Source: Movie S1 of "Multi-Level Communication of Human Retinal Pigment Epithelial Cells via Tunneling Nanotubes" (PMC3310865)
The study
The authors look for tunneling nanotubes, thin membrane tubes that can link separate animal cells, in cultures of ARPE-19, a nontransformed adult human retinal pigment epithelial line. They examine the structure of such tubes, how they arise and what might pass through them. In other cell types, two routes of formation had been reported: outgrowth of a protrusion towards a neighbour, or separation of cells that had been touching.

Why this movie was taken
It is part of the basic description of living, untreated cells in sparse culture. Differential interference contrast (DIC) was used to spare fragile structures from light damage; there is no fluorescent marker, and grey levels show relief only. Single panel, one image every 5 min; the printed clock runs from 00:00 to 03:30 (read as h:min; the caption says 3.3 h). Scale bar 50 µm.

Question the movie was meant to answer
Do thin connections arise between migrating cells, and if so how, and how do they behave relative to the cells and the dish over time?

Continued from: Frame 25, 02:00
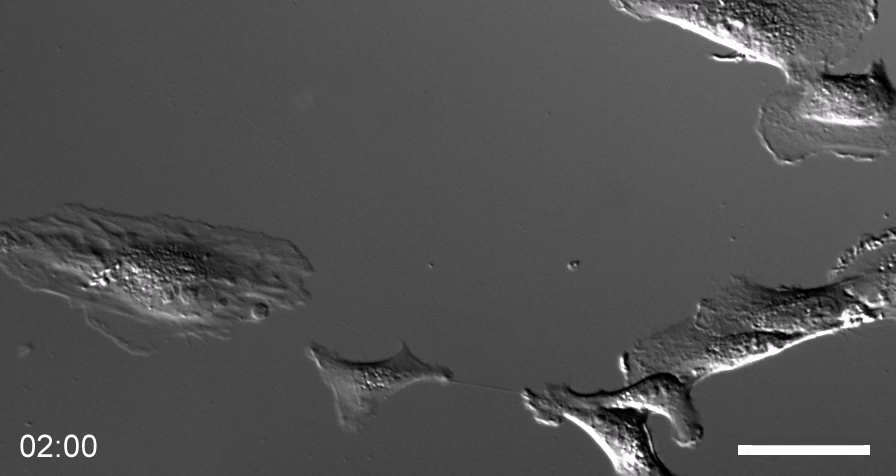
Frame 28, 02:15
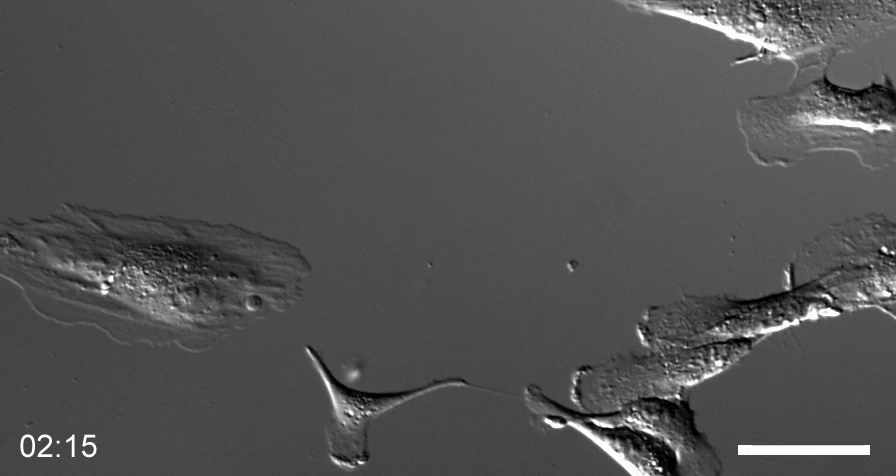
The small strand-bearing cell or fragment is now crawling and contracting on its own. Its triangle narrows to a Y, one corner spike withdraws by 02:10, and a blunt ruffled foot pushes out about 16 µm, mostly after 02:05. This shows active protrusion, but does not settle whether it has a nucleus, since anucleate fragments of other cells can crawl. Its strand-side arm stretches and its tip advances about 5 µm toward the knob, while the strand shortens from about 29 to 24 µm without sag. Strand and arm meet at an angle, so the arm's tip is probably stuck to the dish while the strand is held taut beyond it.

What I called one lower-right cell now looks like at least two. Both fronts advance roughly 20 µm, and the leading one's trailing edge lets go, leaving fine fibres. The knob's side ruffle extends, then collapses by 02:15.

The upper pair's contact is reduced to a strap about 12 µm wide, still a sheet rather than a thread. The lower-left cell broadens its lower lamella. No new thin bridge forms.

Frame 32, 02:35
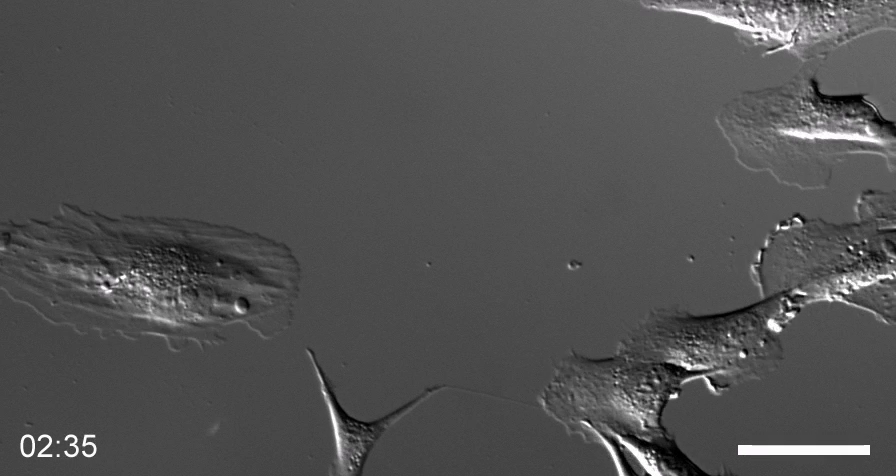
The strand is being drawn out again as both of its ends move apart. It lengthens steadily from about 24 to 38 µm by 02:30, then holds, straight throughout. The small cell or fragment pulls its body about 11 µm away behind a foot that has left the field, while its corner spike stays put. The strand-side arm's tip slips back about 8 µm, so I overstated how firmly it was stuck. Arm membrane probably feeds the growing strand, although elastic stretch could contribute.

At the other end, the knob withdraws as the leading lower-right cell advances about 12 µm over it. By 02:35 the strand meets that cell's ruffled margin, so it may have been handed to a new partner or may still attach to the overlapped knob; DIC cannot tell.

The following cells spread alongside, one pushing out a rim of thick ruffles, probably actin-rich folds. The upper pair's strap thins to a faint trace, possibly separating, as the lower partner's fan advances about 8 µm. No new free-standing bridge forms.

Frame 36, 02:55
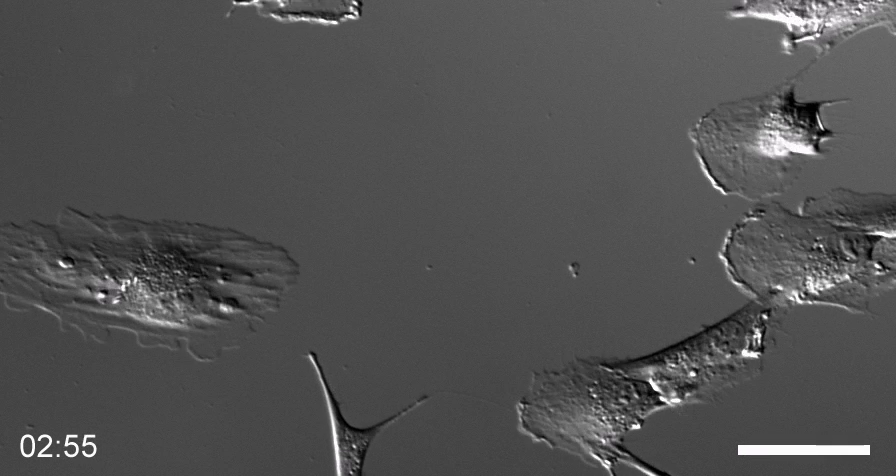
The upper pair is separating, and a thin thread now spans its widened gap. The former strap is replaced by a faint line roughly 20 µm long as the lower partner advances about 9 µm and, after 02:50, pulls in its rear by about 16 µm, leaving spikes. This is the clearest case here of a bridge drawn out of a broad contact rather than grown toward a neighbour; membrane continuity and freedom from the dish remain unproven.

The older strand persists but becomes very faint. It shortens to about 30 µm by 02:50 as the leading lower-right cell advances, then returns to about 34 µm as the small cell's arm tip slips back. It also becomes bowed, by about 1 µm at 02:45 and 1.3 µm at 02:50-02:55 over a span of some 30 µm, the first lasting departure from a straight line. It has probably lost tension, although a brief touch on the dish could also hold a bend.

The following cell's ruffled lamella advances about 11 µm and nearly meets the upper pair's lower partner, broad margin to broad margin. Its connection with the leading cells narrows to a point. Another ruffled cell enters the field.

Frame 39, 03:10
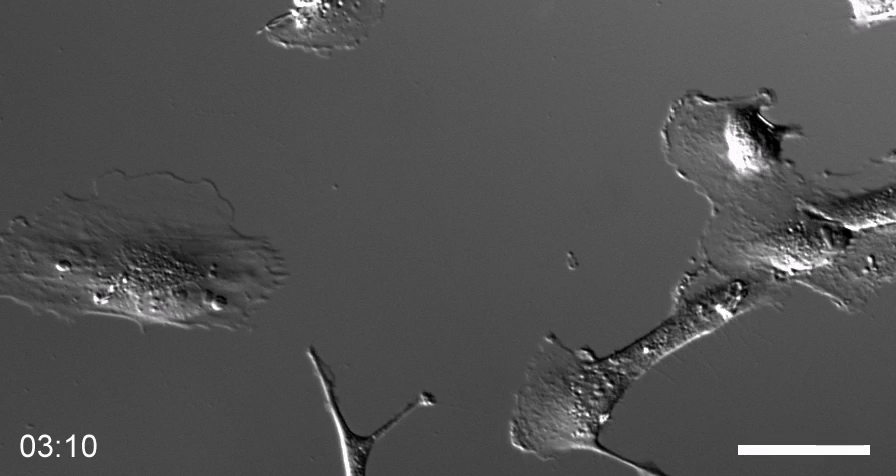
One thin bridge is lost and the other is failing. The thread drawn out of the upper pair's contact lengthens, straight, from about 20-25 to 40 µm as the upper-central cell backs out of the field, and is last visible at 03:05. By 03:10 it is gone, and a small bulb caps the lower partner's corner where it was rooted. Such a bulb probably collects membrane from a thread that broke or detached and recoiled, though the point of failure was not captured. This bridge could therefore be stretched only so far or so long.

The older strand bows further, to about 2 µm at 03:00. At 03:10 a very faint, straight line at least 20 µm long still leaves the small cell's arm and runs toward the leading lower-right cell, but it cannot be followed onto that cell, so its attachment is uncertain. The arm, its tip almost unmoved, now ends in a knob about 6 µm wide. Because the strand still leaves this knob, membrane reeled in from it or local ruffling is as likely as recoil after breakage.

Meanwhile the lower partner and the following cell meet along a broad front by 03:00. Their ruffles fade at the meeting edge, and by 03:05 the free margin is nearly continuous; overlap, junctions or fusion cannot be distinguished. The following cells also widen contact with the leading ones. The lower-left cell pushes out a thin lamella, about 12 µm, reaching no neighbour.

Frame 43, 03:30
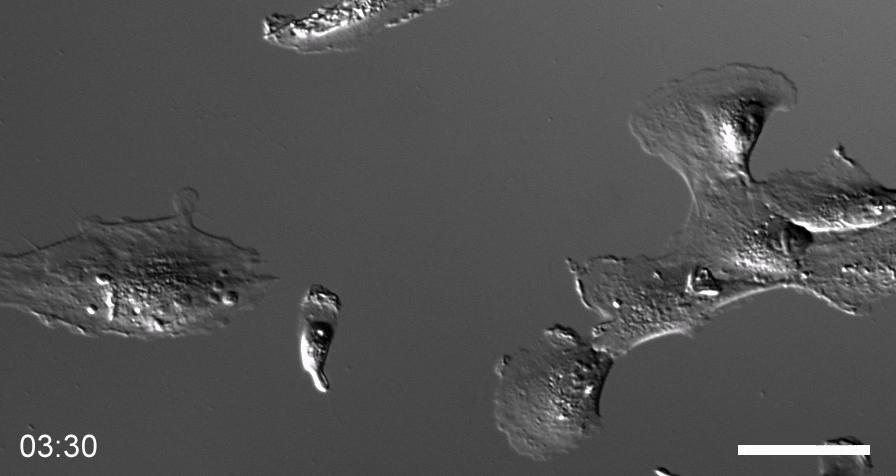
The small cell or fragment has reversed and collapsed into a compact body. The last trace of its strand is gone by 03:15, after which the side arm stays anchored for another frame or two. Its corner spike becomes a thick, ruffled lobe by 03:20. The arm disappears by 03:25 as the opposite end recoils into view, probably by adhesion release and contraction. The whole body is now about 40 µm long; a central round structure could be a nucleus or vacuole.

The leading lower-right cell rounds into a disc. Its tail thins to a fine thread by 03:25 and is gone by 03:30; with its far end beyond the field, this could be a retraction fibre or a bridge. Its contact with the spreading neighbour narrows to a short neck.

The lower partner absorbs its bulb, supporting recoiled membrane, and its fan advances 10-13 µm there. Its margin remains traceable over the adjoining sheet, favouring overlap over fusion. The lower-left cell withdraws its exploratory lamella, leaving short-lived fibres.

Across this movie, the thin bridge whose origin was best captured arose by separation; no protrusion visibly grew into one.

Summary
Sparse ARPE-19 cells crawl by extending ruffled lamellae, presumably driven by actin, and releasing their rears. Most contacts form when broad margins meet, as in the upper pair at 01:15-01:20 and the slender and central cells by 01:40. Withdrawing rears also leave retraction fibres that reach no partner (00:10-00:35).

One thin strand, present from the start, ran from the slender cell to the tip of a narrow process lying along the central cell. It lengthened to about 100 µm by 00:50 as that process withdrew along the central cell's tail (00:35-00:50) into a granular expansion. The slender cell reversed by 01:00-01:10, and the strand shortened without sagging. By 01:50 the expansion had separated from its neighbours as a small cell or fragment. The strand shrank to about 24 µm by 02:15, stretched again, possibly changed partner at 02:35, bowed from about 02:45, was still faintly visible at 03:10 and gone by 03:15. A second thread, drawn from the separating upper pair by 02:55, lasted about 10 min and left a terminal bulb.

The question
Partly answered. Thin connections do arise between migrating cells: the best-captured one formed by separation, as the upper pair's sheet contact narrowed to a strap (02:15) and then a thread (02:55), gone by 03:10. No protrusion visibly grew into a bridge, but one movie cannot exclude that route, one of the two main formation modes described in other cells (PMC13237313). The older strand's origin predates recording.

That strand stayed straight to within about 1 µm until 02:40, moved with its cells, swept past stationary particles (00:25-00:30), pivoted (01:10) and changed length (00:50-02:35), so it was probably taut and free of the dish between its ends. It then bowed by up to 2 µm (03:00), so tension probably fell before it was lost. Retraction fibres instead kept nearly fixed far ends. DIC cannot establish suspension height, membrane continuity or transport.

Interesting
1. The strand's far end withdrew about 10 µm per 5 min (00:35-00:50), slowed by 01:00, then stopped. It sat on the tip of a process separated by a seam from the central cell, so a bridge can seem to join a cell it merely lies beside. The withdrawal is clear; whether the process contracted or was peeled off is not. Test: label the cells with different membrane dyes, image adhesion proteins such as N-cadherin, and inhibit myosin.

2. The strand shortened from about 100 to 24 µm, essentially straight throughout. An attached particle suggests uptake at the slender-cell end (01:40), then at the other (by 01:45). Moderately sure for uptake; elastic recoil may contribute. Test: photobleach marks on membrane-labelled strands, with and without actin or myosin inhibitors.

3. A small body separated (01:50), crawled (02:15) and later contracted (03:30). Pinched-off cytoplasm could remain motile and hold a bridge, so some apparent cell-cell bridges may join a cell to a fragment. Its independent movement is clear; lack of a nucleus is only a guess. Test: live nuclear dye, with membrane labelling from before separation.

